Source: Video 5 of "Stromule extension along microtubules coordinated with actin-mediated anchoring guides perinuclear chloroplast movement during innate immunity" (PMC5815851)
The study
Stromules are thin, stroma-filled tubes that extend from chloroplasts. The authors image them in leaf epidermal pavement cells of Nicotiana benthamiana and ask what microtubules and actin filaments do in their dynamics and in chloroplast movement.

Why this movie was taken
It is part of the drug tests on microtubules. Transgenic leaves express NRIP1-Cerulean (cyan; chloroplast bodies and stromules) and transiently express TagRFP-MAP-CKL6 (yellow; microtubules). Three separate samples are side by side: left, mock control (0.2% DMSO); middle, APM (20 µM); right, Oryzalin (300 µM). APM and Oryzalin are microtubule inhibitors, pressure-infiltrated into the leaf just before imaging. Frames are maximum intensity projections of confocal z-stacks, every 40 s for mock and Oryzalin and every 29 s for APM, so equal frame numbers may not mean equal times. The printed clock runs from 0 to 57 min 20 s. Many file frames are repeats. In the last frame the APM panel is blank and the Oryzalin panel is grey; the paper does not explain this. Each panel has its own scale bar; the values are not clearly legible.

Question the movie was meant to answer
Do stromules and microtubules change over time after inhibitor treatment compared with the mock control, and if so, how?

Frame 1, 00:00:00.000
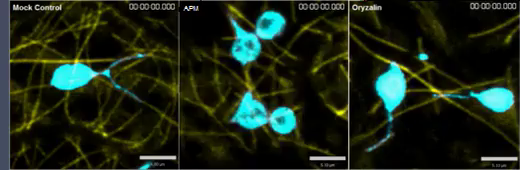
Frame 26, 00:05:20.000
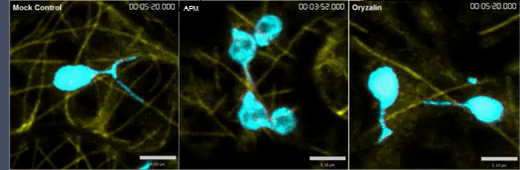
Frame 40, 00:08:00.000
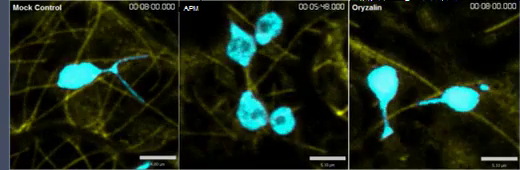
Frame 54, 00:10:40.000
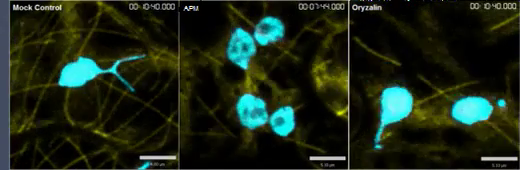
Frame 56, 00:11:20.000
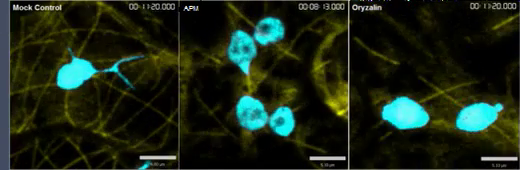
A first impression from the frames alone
A short microtubule remnant appears where the flared stromule tip had been, with a similar orientation, and outlasts the stromule. Seen: the distal stromule runs obliquely at the start, with mixed NRIP1-Cerulean and MAP-CKL6 signal at its kink. The tip flares into a triangle at 3:20 with one edge along roughly that line, and holds it to about 8:00. When the stromule is gone at 11:20, a short oblique MAP-CKL6 segment lies at nearly the same place and angle. It stays visible to about 22:00, possibly longer. Inference: the tip may have spread along a short stable microtubule that the bright stroma partly hid, then released without losing it. This weakens the idea in the notes that local microtubule loss under the tip caused retraction, and suggests the bond failed rather than the track. A flared tip suggests contact along a length, not at a point.

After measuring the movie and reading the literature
Microtubule stub remains after a stromule tip leaves
In one chloroplast of an oryzalin-treated leaf cell, the end of a stroma-filled tube lay over a microtubule and shortened with it for about eight minutes, then retracted although a short piece of that microtubule was still there; the paper's own figure points to the leftover piece.

Three tests this claim needs could not be run: depth, raw channels, and a count of flared tips over microtubules. Everything below concerns one stromule in one movie.

Stromules are stroma-filled tubes that, according to this paper, extend along microtubules. The question is what happened under one flared tip as oryzalin removed the microtubules.

The observation holds. In the red display channel a microtubule lies under the oblique end of the stromule from the first frame and under the lower-right edge of the later triangle. At frames 22, 30 and 36 the edge facing it is red (78-96) and the opposite edge is not (20-33); at frame 12 the contrast is weak, and frames 40-46 could not be tested. Red also falls from 49 to 29 when the cyan leaves, so some spill-over is possible. The line left at 11:20 keeps its distance of about 13 pixels from a parallel microtubule. A line as strong is found at 2% of shifted sites, though the angle is loosely fixed: a 20-degree rotation scores almost as well.

For the first eight minutes the free end of the microtubule and the end of the stroma withdraw together, from about 33 to 15 pixels of microtubule, while the other end stays put. The triangle is what remains of a longer overlap. Stroma still covered the stub at 10:00. By 10:40 the body has moved about 27 pixels and the tip is past the stub; by 11:20 the stromule is gone. The stub is clear to about 20:00 and uncertain afterwards.

So microtubule shortening matches most of the loss of overlap, but complete loss was not needed for the last step. The first reader is half right: the track was still there at release, but had not been stable. Whether a bond failed, the moving body tore the tip free, or an unlabelled actin or ER contact gave way is untested.

One untreated stromule in Video 2 leaves a microtubule that persists. The specific pattern, a flared tip leaving a stub, was found in none of the five other movies opened.

The source paper largely has this. It says segment and stromule shortened together and the stromule "retracted from and changed course from the MT", and the arrowhead in Figure 3A at 15 min points at the stub. The caption ascribes retraction to depolymerization. PMC10726010 describes retraction on loss of ER contact. What is added is lengths, times and a coincident body shift for one event.

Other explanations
1. Mechanical dislodging: the body moves about 27 px between 10:00 and 10:40 and carries the tip off. For: coincides with release; tip goes past the stub rather than towards the body; stroma covered the stub until 10:00. Against: order within one 40 s interval is unknown. Compatible as the last step; about 0.55 as the trigger.

2. Anchor elsewhere (actin or ER) failed and the MT is incidental. For: the paper reports actin anchors; PMC10726010 reports quick retraction when ER contact breaks. Against: MT and stroma ends shorten together. Unlabelled here, so untested; about 0.25.

3. Projection coincidence at different depths. Against: 2% and 0.4% chance matches, shared shortening. No z data; about 0.1.

4. Bleed-through before release. For: red falls as cyan leaves. Against: edge asymmetry, beak controls, and the line persists with no cyan. About 0.05 as the whole cause.

5. The segment is the neighbouring long MT shifted: excluded, both are seen together about 13 px apart.

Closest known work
PMC5815851 (source, opened) is nearest: same chloroplast, same shortening, same leftover MT in Figure 3A; also tip contact and transfer between MTs in Video 2. Left as new: only the measured lengths and times, and the coincidence of release with the body shift, in one event.

PMC10726010 (opened at passages): stromule retracts quickly when contact with ER breaks; same idea of contact failure, different partner, no MT label in the passages read.

PMC7090928 (not opened; abstract opening only): membrane tubes coupled to dynamic MT ends, ER and in vitro; not plastids.

Erickson et al. 2018 Plant J (XopL, MTs and stromules) is cited in PMC10726010 but was not found in the open collection and not read.

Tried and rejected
Bleed-through as sole source (rejected). Remnant being the neighbouring MT (rejected). A separate second phase in which stroma withdraws from a halted MT end before release: suggested by frames 44-46, contradicted by frame 50, dropped. Video 9 frames 33-45 as a repeat: the MT seen after retraction lies at a different angle. Video 11 frames 165-212: no clear stub. A fixed-line measurement in Video 2 fell to 8-14 after the stromule left, which went against persistence; allowing small shift and rotation recovered a ridge of 35-43. In a check the top-right reference was misplaced and is not used; the long-MT reference also fades from about 55 to 20-30, so loss of MT and bleaching were not separated.

